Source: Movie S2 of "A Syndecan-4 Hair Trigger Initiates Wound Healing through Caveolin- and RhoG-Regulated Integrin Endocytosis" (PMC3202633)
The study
The authors ask how the fibronectin receptors syndecan-4 and α5β1-integrin influence each other in fibroblasts, using atomic force microscopy, live imaging, biochemistry and wound healing in mice.

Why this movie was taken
It tests whether two proteins, caveolin-1 and RhoG, matter for how surface integrin behaves when syndecan-4 is engaged. Mouse embryonic fibroblasts (MEFs) expressing β1-integrin-GFP were spread on 50K, a fibronectin fragment that binds integrin but not syndecan-4. Three panels, top to bottom: A, non-targeting control siRNA; B, caveolin-1 siRNA; C, RhoG siRNA. Imaging is TIRF (about 70 nm penetration depth), so only GFP close to the substrate is seen. Rainbow false colour shows GFP intensity (in these frames, dark blue is low and green higher). Cells were filmed for 5 min, then H/0, a soluble syndecan-binding fragment of fibronectin, was added (white flash) and filming continued for about 5 min. 0.5 frames per second (2 s apart), about 10 min in total. No clock or scale bar is visible in the frames supplied.

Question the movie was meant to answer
Does the β1-integrin signal near the substrate change after H/0 is added, and does the response differ between the three siRNA treatments?

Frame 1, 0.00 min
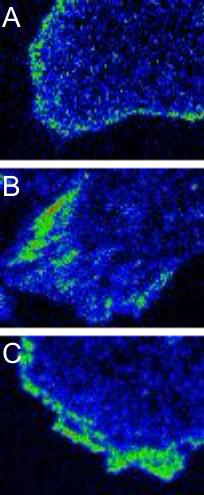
These fibroblasts hold onto the substrate through integrins containing β1-GFP, which link bound fibronectin to actin via adaptors such as talin. In fibroblasts generally, full adhesion signalling on fibronectin also needs syndecan-4, whose heparan sulphate chains bind a separate site and signal through PKCα to Rho-family GTPases. The 50K substrate engages integrin alone, so adding soluble H/0 later supplies the missing syndecan signal. Surface integrin is also continually internalised and recycled. Caveolin-1 (caveolar uptake) and RhoG are the candidate links, and each is depleted in one cell. TIRF reports β1 in the ventral membrane and just above it, so a fall in signal could mean endocytosis, but also membrane lifting, lateral dispersal or bleaching.

Before H/0, all three cells are spread and already have β1 concentrated near their margins. The control cell carries a narrow, broken rim of small clusters, with fine puncta across its ventral membrane. The caveolin-1-depleted cell has large elongated patches along one edge and smaller ones further in, probably adhesions under tension. The RhoG-depleted cell has a thick marginal band, partly in two rows, broadest at a protruding corner. With one cell per treatment, these starting differences may reflect cell shape or GFP expression rather than knockdown.

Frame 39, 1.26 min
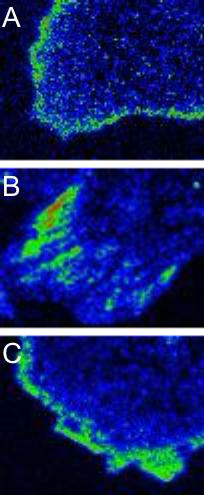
Before H/0, the control and RhoG-depleted cells hold a steady pool of β1 at the substrate. Neither marginal band dims over this first 1.3 min, so ordinary turnover and bleaching remove little net signal. That makes bleaching a weaker explanation for any rapid loss later.

The caveolin-1-depleted cell instead gains β1 in its adhesions, by roughly a tenth overall. The gain is largest at its far margin, where a faint patch gathers β1 from about 0.4 min, lengthens along the edge by about 0.8 min and then persists about a third stronger than it began. This adhesion is probably growing and maturing under actomyosin pull. The large patch strengthens at its core, and the inner adhesions resolve into parallel streaks, probably aligned with stress fibres. The ventral membrane between them also brightens slightly, so a small focus or height change contributes, but it is too small to explain the far-margin gain. Caveolin-1 loss evidently does not prevent adhesion growth in this cell, but one cell cannot show that it causes it.

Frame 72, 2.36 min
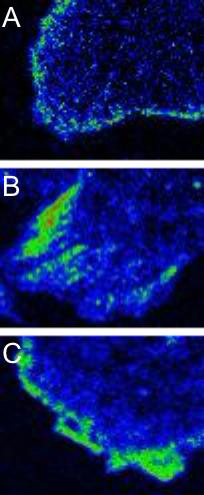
The three cells still hold their β1 near the substrate without syndecan-4 engagement, so adhesion to 50K alone sustains this pool for at least 2.4 min. The control cell's rim and ventral puncta look weaker at the end, but they have fallen and recovered together several times in this interval, so this drop is not a net loss. Changes shared by rim and interior point to membrane height, focus or noise in a dim cell more than to exchange at adhesions, so any H/0 response must be larger and sustained.

The caveolin-1-depleted cell makes the clearest change. A thin, β1-poor veil of membrane spreads across its concave margin, between the pointed corner and the lower lobe, at about 1.5 min and is withdrawn by about 2.1 min. It is probably a brief lamellipodium that failed to stabilise, since no β1 cluster forms in it. The large patch, inner streaks and far-margin adhesion stay in place behind it. The RhoG-depleted cell keeps its two-row band and strong corner. Neither knockdown visibly destabilises existing adhesions over this interval.

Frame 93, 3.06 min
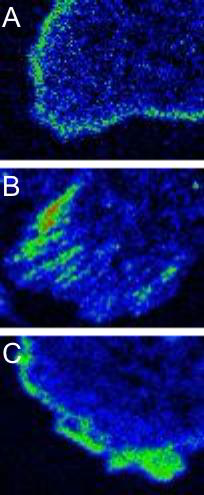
The cells are still in the integrin-only state, with no H/0 flash yet, and each keeps its main β1 pool at the substrate. The control cell's rim is again nearly continuous after its dip at 2.36 min, which supports reading the dip as fluctuation. Its edge neither advances nor retracts by more than a small fraction of the rim's width.

The caveolin-1-depleted cell is again remodelling most, this time by moving its edge. From about 2.5 min a thin sheet of β1-poor membrane pushes out beyond the far-margin adhesion, leaving that adhesion behind the new edge, as expected when a lamellipodium advances past an anchored contact. The concave margin on the other side of the lower lobe sits slightly further in than before. The large patch, inner streaks and far-margin adhesion flicker in strength but keep their places and alignment, so protrusion does not require these adhesions to let go. The RhoG-depleted cell keeps its marginal band and protruding corner, so its large adhesions also remain stable without syndecan-4 engagement.

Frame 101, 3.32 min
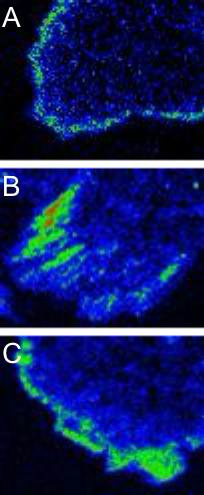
The cells remain in the integrin-only state, with no H/0 flash yet, and none shows a sustained change in β1 over these 16 s. The control cell's rim and ventral puncta are weaker at the end, but the drop appears within about 2 s and affects edge and interior together. Endocytosis would be unlikely to clear β1 so fast and so evenly, so a small focus or illumination change, or noise in this dim cell, is more likely. Its margin stays in place.

The RhoG-depleted cell retains its two-row band and strong corner, but a faint fringe of β1-poor membrane now appears just outside the corner and in the notch between its lobes. This is probably a small protrusion, although the band has also become slightly less sharp, and blur would widen the edge too. RhoG loss thus may not prevent local protrusion in this cell. The caveolin-1-depleted cell's large patch narrows and broadens repeatedly, and an inner streak ends brighter and more continuous, so these changes are fluctuation rather than net loss. The streaks keep their alignment, as expected for anchored adhesions.

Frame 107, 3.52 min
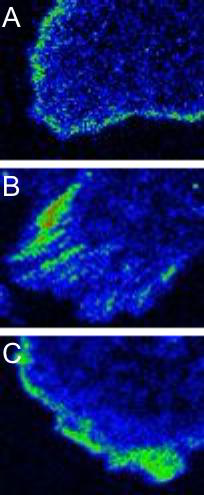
The cells are still in the integrin-only state, with no H/0 flash yet, and none shows a net change in β1 at the substrate over these 12 s. The control cell's rim and ventral signal recover within a few seconds of the dip at 3.32 min, which supports reading that dip as a transient fluctuation rather than endocytosis. Clusters along its lower margin strengthen near 3.46 min and fall back by the next frame. That is too brief to be an adhesion assembling and disassembling, so it is probably noise or tiny changes in membrane height.

The caveolin-1-depleted cell keeps its large patch, parallel streaks and far-margin adhesion. The patch looks narrower only in the last frame, so this is not yet remodelling. The RhoG-depleted cell holds its band and protruding corner, and the gap between the band's two rows varies without a trend. Integrin binding to 50K therefore still sustains all three pools.

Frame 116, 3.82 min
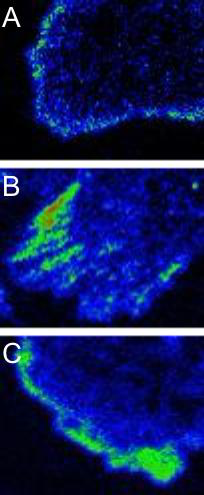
The cells remain in the integrin-only state, with no H/0 flash yet, and none shows a sustained change in β1 at the substrate over these 18 s. The control cell's rim and ventral puncta keep most of their signal until 3.79 min, then weaken together within about 2 s while the margin stays put. This resembles the dips at 2.36 and 3.32 min, both of which recovered, so a small focus change or noise remains likelier than endocytosis. Whether it recovers will test that.

The caveolin-1-depleted cell keeps its large patch, aligned inner streaks and far-margin adhesion. A faint cluster of β1 between the inner streaks and that margin is slightly clearer in several later frames, possibly a small nascent adhesion, but it is barely above the flicker. The RhoG-depleted cell holds its corner and band. The band's inner row looks weaker at the end, but its strength has varied throughout, so this is not yet disassembly.

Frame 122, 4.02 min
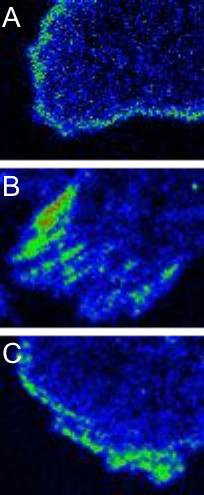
The cells are still in the integrin-only state, with no H/0 flash yet, and integrin binding to 50K continues to hold β1 at the substrate. The control cell's rim and ventral puncta recover within about 2 s of the 3.82 min dip, weaken again near 3.95 min and return by 4.02 min. That reversibility again argues against endocytosis.

In the RhoG-depleted cell, the smooth band and solid corner resolve into beaded clusters in two rows between 3.85 and 3.89 min, and stay that way. The whole margin changes within 2 s without moving, so a focus shift is likelier than adhesions breaking up. The weaker inner row I noted at 3.82 min was therefore probably blur, and the corner's lower signal is not evidence of β1 loss.

The caveolin-1-depleted cell keeps its large patch and aligned streaks. Its far-margin adhesion ends slightly weaker while a neighbouring cluster strengthens, possibly local β1 exchange but still within flicker.

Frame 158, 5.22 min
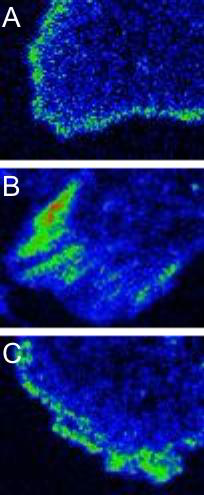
The cells receive H/0 in this interval: the flash fills 4.92-5.02 min. No cell loses β1 abruptly across it. Before the addition, the control cell's rim and ventral membrane dim together. Both are restored in the first frames after it along an unmoved margin. The rim's excess over the ventral membrane stays constant through this pre-H/0 dimming, so it reflects focus or illumination rather than β1 leaving adhesions. The recovery likewise need not be integrin recruitment.

The RhoG-depleted cell's corner keeps the two lobes it has had from the start. The lobe at the tip is patchier than in the first minutes, perhaps from local turnover, but that begins before H/0 and is not a response to it. The caveolin-1-depleted cell keeps its large patch and aligned inner streaks, with the main streak at its strongest. Across the addition the distinct clusters in its lower lobe blur into a smoother sheet, which could be a focus step. If syndecan-4 engagement triggers endocytosis, signalling and vesicle uptake should take longer than these first seconds, so a sustained decline is the test.

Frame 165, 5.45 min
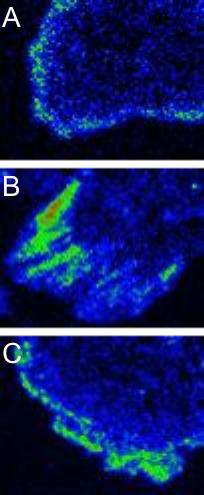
About 0.2-0.4 min after the H/0 addition, the control cell may be starting to lose β1 from the substrate, but this is not yet established. Its rim weakens over several frames from about 5.28 min and is thinnest at 5.45 min, with the margin in place. That is more gradual than the earlier 2-s dips and would fit early uptake or release of integrin from adhesions. However, the decline starts from the unusually strong frames just after the addition, and the ventral signal fades too, so a return from that high or a focus drift could look the same.

The caveolin-1-depleted cell retains its strong patch core, aligned inner streaks and far-margin adhesion at full strength, so its anchored adhesions are not yet responding. The RhoG-depleted cell keeps its two-row band and both lobes of its corner, with no change beyond flicker.

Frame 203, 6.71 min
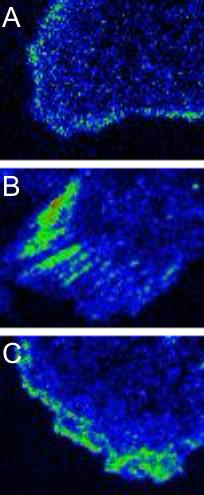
By about 1.7 min after H/0, the control cell has lost β1 from its marginal clusters. Rim and interior still flicker together, with highs at 6.08 and 6.51 min, but the rim's excess over the ventral membrane, constant before H/0, is now down by about a sixth. The margin has not moved. This selective fading fits integrin leaving adhesions by uptake or dispersal better than focus or bleaching, which should affect the interior too.

The caveolin-1-depleted cell also changes, but at its periphery. The clusters near the tip of its lower lobe, the patch end beside the pointed corner and the far-margin adhesion each weaken by roughly 10-20%, while the patch core and main inner streak lose about 5%. Meanwhile the lower lobe's smooth signal resolves into short streaks parallel to each other, probably small adhesions on stress fibres. The RhoG-depleted cell keeps its band and corner almost unchanged. The control and RhoG-depleted cells are therefore beginning to diverge, and caveolin-1 loss does not stop all remodelling.

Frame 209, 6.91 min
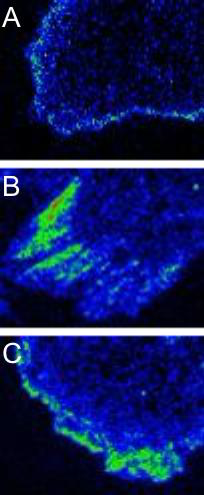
About 1.9 min after H/0, the control cell's marginal clusters remain depleted, but nothing further is lost over these 12 s. Rim and ventral puncta drop together within about 2 s at the end. The rim's excess over the interior is unchanged through that drop, so it is a focus or illumination dip laid over the slower β1 loss and not a burst of endocytosis. The margin is unmoved.

The caveolin-1-depleted cell keeps its large patch and main inner streak, while the smaller streaks beside it blur together. Its far-margin adhesion is still present and slightly broader at 6.91 min, so its weakening has not gone to disassembly. The RhoG-depleted cell retains a strong corner and outer row, with the inner row fainter only within its earlier variation. Its large adhesions continue to hold β1 while the control cell's small ones have thinned, although size and GFP level differ between the cells as well as RhoG.

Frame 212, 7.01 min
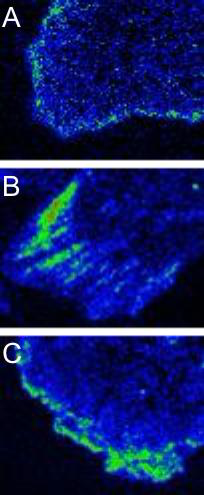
The control cell's dip reverses within about 6 s, but its rim regains only part of its earlier strength, about 2 min after H/0. Side margin and fine ventral puncta come back together by 7.01 min, with the edge in place. New β1 would hardly be delivered everywhere at once this quickly, so the rebound is a focus or illumination change rather than recycling. Even at this high, the rim is weaker than at its highs before H/0, so the slower loss from its clusters is not undone.

The caveolin-1-depleted cell keeps its large patch, while its main inner streak looks shorter and the smaller ones separate into parallel lines by 7.01 min. Their shared alignment again fits anchorage to stress fibres, but one frame cannot show disassembly. Its far-margin adhesion flickers without disappearing. The RhoG-depleted cell keeps its corner, and the inner row is distinct again, so its fading at 6.91 min was not β1 turnover.

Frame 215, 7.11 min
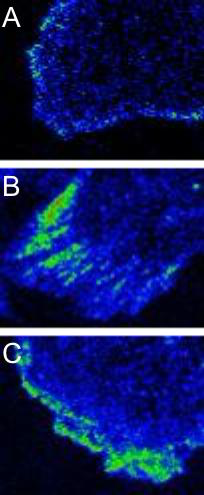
The control cell's signal dips again about 2.1 min after H/0, without a matching step in adhesion loss. Ventral puncta thin from 7.04 min and rim and interior are weak together by 7.11 min, with the edge in place. A shared fall over about 6 s is too fast and too uniform for endocytosis, so focus or illumination is likelier. The underlying change is slower: the rim's excess over the ventral membrane is about a fifth below its pre-H/0 level, consistent with β1 leaving the marginal clusters over the past two minutes.

The caveolin-1-depleted cell keeps its large patch and aligned streaks, and its main inner streak regains length, so the shortening at 7.01 min was not disassembly. The RhoG-depleted cell retains its two rows and corner without a matching fall. Both knockdown cells have stronger adhesions than the control, which makes a small loss harder to see by eye.

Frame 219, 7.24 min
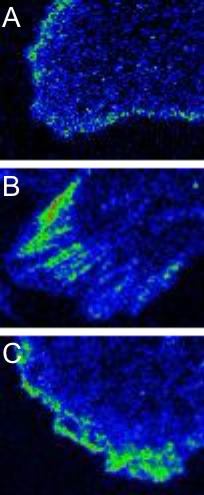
The control cell's dip reverses again, about 2.2 min after H/0, yet its rim stays below its earlier strength. Lower-margin clusters return within 2 s, weaken at 7.18 min, then build until the rim is nearly continuous at 7.24 min, with ventral puncta back and the edge unmoved. The rim and interior rise together, so this is not β1 returning to adhesions. At this high the rim is still clearly weaker than at its highs around the H/0 addition, which is what net integrin loss from the clusters predicts.

The caveolin-1-depleted cell keeps its large patch and aligned inner streaks. By 7.24 min the signal between the streaks is lower while the far-margin adhesion is clearer, which looks more like sharper focus than β1 leaving the membrane. The RhoG-depleted cell holds its corner and both rows, with the gap between them more distinct at the end, within its earlier variation. The control cell is therefore the one losing its rim.

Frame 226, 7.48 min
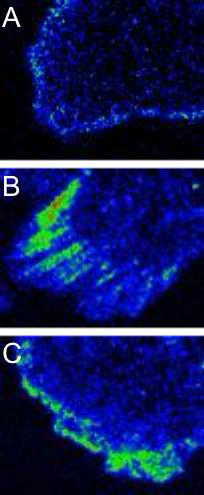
About 2.5 min after H/0, the control cell continues to lose β1 from its marginal clusters. Rim and ventral puncta drop by 7.31 min, then recover only partly at 7.38-7.44 min, without regaining the nearly continuous rim of 7.24 min. Fast flicker still affects the whole cell, but the rim's excess over the ventral membrane also falls slightly and is more than a fifth below its pre-H/0 level. The thin remaining rim lies along an unmoved margin, so the loss is not retraction. It would fit syndecan-4-triggered uptake outpacing recycling, although TIRF cannot tell uptake from dispersal.

The caveolin-1-depleted cell keeps its patch core and parallel streaks. The patch narrows partway along at 7.41 min, refills, and narrows again at 7.48 min, so this is not disassembly. The RhoG-depleted cell holds its corner and two-row band without a sustained fall.

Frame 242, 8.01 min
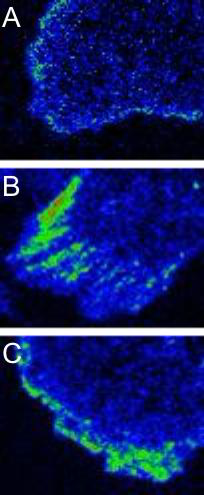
About 3 min after H/0, the control cell holds less β1 in its rim, now nearly a quarter below the pre-H/0 excess over the ventral membrane. Rim and puncta return after the 7.48 min low and again at 8.01 min, but each recovery is dimmer than those in the first minute after H/0. The margin is essentially unmoved. One lower-margin cluster is brighter at 7.74 and 7.84 min, then gone by 7.91 min, which barely exceeds the flicker.

The caveolin-1-depleted cell keeps its patch core and main streak, and the short parallel streaks across its lower lobe persist. Its concave margin, between the pointed corner and the lower lobe, has begun to draw inward, so membrane without strong adhesions is withdrawing or lifting while the anchored corner stays put. The far-margin adhesion flickers and is weak at the end. The RhoG-depleted cell retains its corner and outer row, with the inner row fainter only at the end. The control rim is thus fading while the RhoG-depleted band is not.

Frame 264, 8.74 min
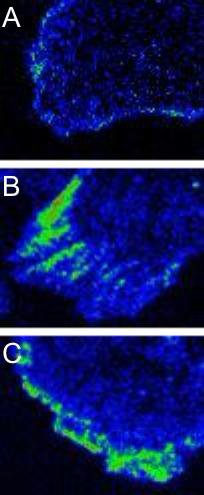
About 3.7 min after H/0, the control cell's rim remains about a quarter weaker relative to the ventral membrane than before the addition. The low at 8.74 min, with much of the interior dark, is a shared dip like the earlier ones, since fine puncta and lower-margin clusters returned at 8.50-8.60 min. Those recoveries still fall short of the earlier highs, so the loss from the marginal clusters is sustained, even though little is added to it in this interval.

The caveolin-1-depleted cell keeps its patch, and its main inner streak is continuous again, so the break at 8.01 min was not disassembly. Its far-margin adhesion weakens further, while the concave margin continues to draw inward. The RhoG-depleted cell's corner and outer row look slightly stronger from about 8.2 min. Its ventral membrane brightens too, so this may be height or focus rather than recruitment, but it shows no loss. Adhesion loss after H/0 is therefore clear in the control and absent in the RhoG-depleted cell, within the limit of one cell each.

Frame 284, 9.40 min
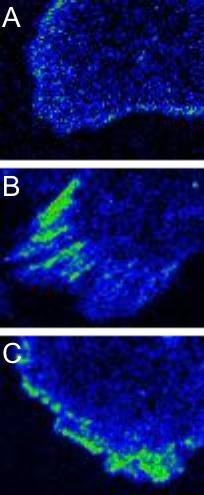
About 4.4 min after H/0, the control cell's rim is weaker still, with its excess over the ventral membrane about 30% below the pre-H/0 level. Ventral signal dips and returns as before, and the interior is no dimmer than two minutes ago, so what declines is specifically the marginal clusters. The lower margin also begins to creep inward by a fraction of the rim's width, so slight retraction or drift may now contribute. The scattered puncta at 9.40 min are not clear evidence of integrin spreading inward, because the rim band itself has not broadened.

The caveolin-1-depleted cell keeps its large patch and parallel streaks, but the patch core dims and the far-margin adhesion drops near 9.1 min without recovering by 9.40 min. Its other streaks fade less, so this margin adhesion is probably disassembling or lifting. The RhoG-depleted cell retains its corner and outer row at nearly the same strength. Some adhesions thus lose β1 without caveolin-1, while RhoG-depleted adhesions hold.

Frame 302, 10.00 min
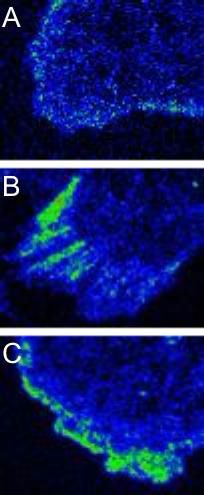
By about 5 min after H/0, the control cell has lost a substantial part of its marginal β1. Clusters still brighten and fade, as at 9.50 and 9.70 min, and puncta line both margins at 10.00 min, but the rim's excess over the ventral membrane is about a third below its pre-H/0 level and the lowest so far. The lower margin has crept inward by less than half the rim's width. Following the edge, the loss remains, so retraction alone does not explain it.

The caveolin-1-depleted cell keeps its large patch and aligned inner streaks, but the patch core is now dimmer than at any earlier time. Its far-margin adhesion is reduced to a thin line at about two-thirds of its strength at the H/0 addition, and its concave margin is drawn further in. It therefore also loses β1, mainly from the periphery, by about a fifth overall. The RhoG-depleted cell keeps its outer row and two-lobed corner almost unchanged. That fits RhoG being needed for the loss; the caveolin-1 result is a smaller loss rather than none, and vesicle uptake itself is not seen.

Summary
These fibroblasts grip 50K through β1-integrin, which is continually exchanged, internalised and recycled. Before H/0 (flash at 4.92-5.02 min), adhesions persist without syndecan-4 engagement. The control cell has a thin marginal rim. Its whole-cell flicker and the dimming after 3.5 min affect rim and interior together, so the rim's excess over the ventral membrane stays constant. The caveolin-1-depleted cell builds a far-margin adhesion in its first minute and makes two brief thin protrusions, at about 1.5 and 2.5-3.3 min. The RhoG-depleted cell keeps a two-row band and a two-lobed corner.

After H/0, the control rim's excess falls steadily, by about a sixth by 7 min and a third by 10 min, with no broadening and only slight late inward movement of the edge. The caveolin-1-depleted cell loses about a fifth, mostly from its far margin, patch end and lower lobe, and its concave margin draws inward from about 6.5 min; its large patch and inner streaks persist. The RhoG-depleted band and corner change by only a few per cent.

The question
Yes, in these cells: β1 near the substrate falls after H/0 in the control, hardly at all with RhoG depleted, and less with caveolin-1 depleted. Fast dips on single frames hide this by eye. Bleaching is unlikely to explain the control, because its rim was stable for 4.9 min beforehand. In the study's companion movie, a cell given H/0 loses its rim similarly, whereas a cell given heparin-blocked H/0 loses only about a seventh. The caveolin-1-depleted loss is close to that background. The result fits syndecan-4 driving β1 loss through RhoG and caveolin-1. H/0 also induces caveolin-dependent Rac1 uptake in fibroblasts (PMC4505459). With one cell per treatment, unequal adhesion size and a false-colour scale, it is not conclusive, and endocytosis itself is not seen.

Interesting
1. The control rim fades in place, while the ventral membrane beside it does not gain β1. This favours removal over local dispersal, with low confidence, as diluted β1 could be missed. Single-particle tracking of β1 with a membrane-height marker would separate dispersal, lifting and endocytosis.

2. The caveolin-1-depleted cell loses peripheral clusters while an array of short parallel streaks appears across its lower lobe after H/0, and anchored inner adhesions persist. Tension or adhesion size may protect β1, independently of caveolin-1. Moderate confidence in the pattern, low in the cause, as the streaks follow a focus step. Imaging actin and paxillin, with mild myosin inhibition before H/0 and a re-expression rescue, would test this.

3. The RhoG-depleted cell's adhesions are large and stable from the start. In other cells, RhoG silencing itself gives larger, longer-lived adhesions (PMC6435757), so its resistance to H/0 could reflect slower adhesion turnover rather than blocked uptake. Moderate confidence in the stability, low in the cause. Comparing adhesions of matched size in control and RhoG-depleted cells, with surface-biotin uptake assays, would separate these.

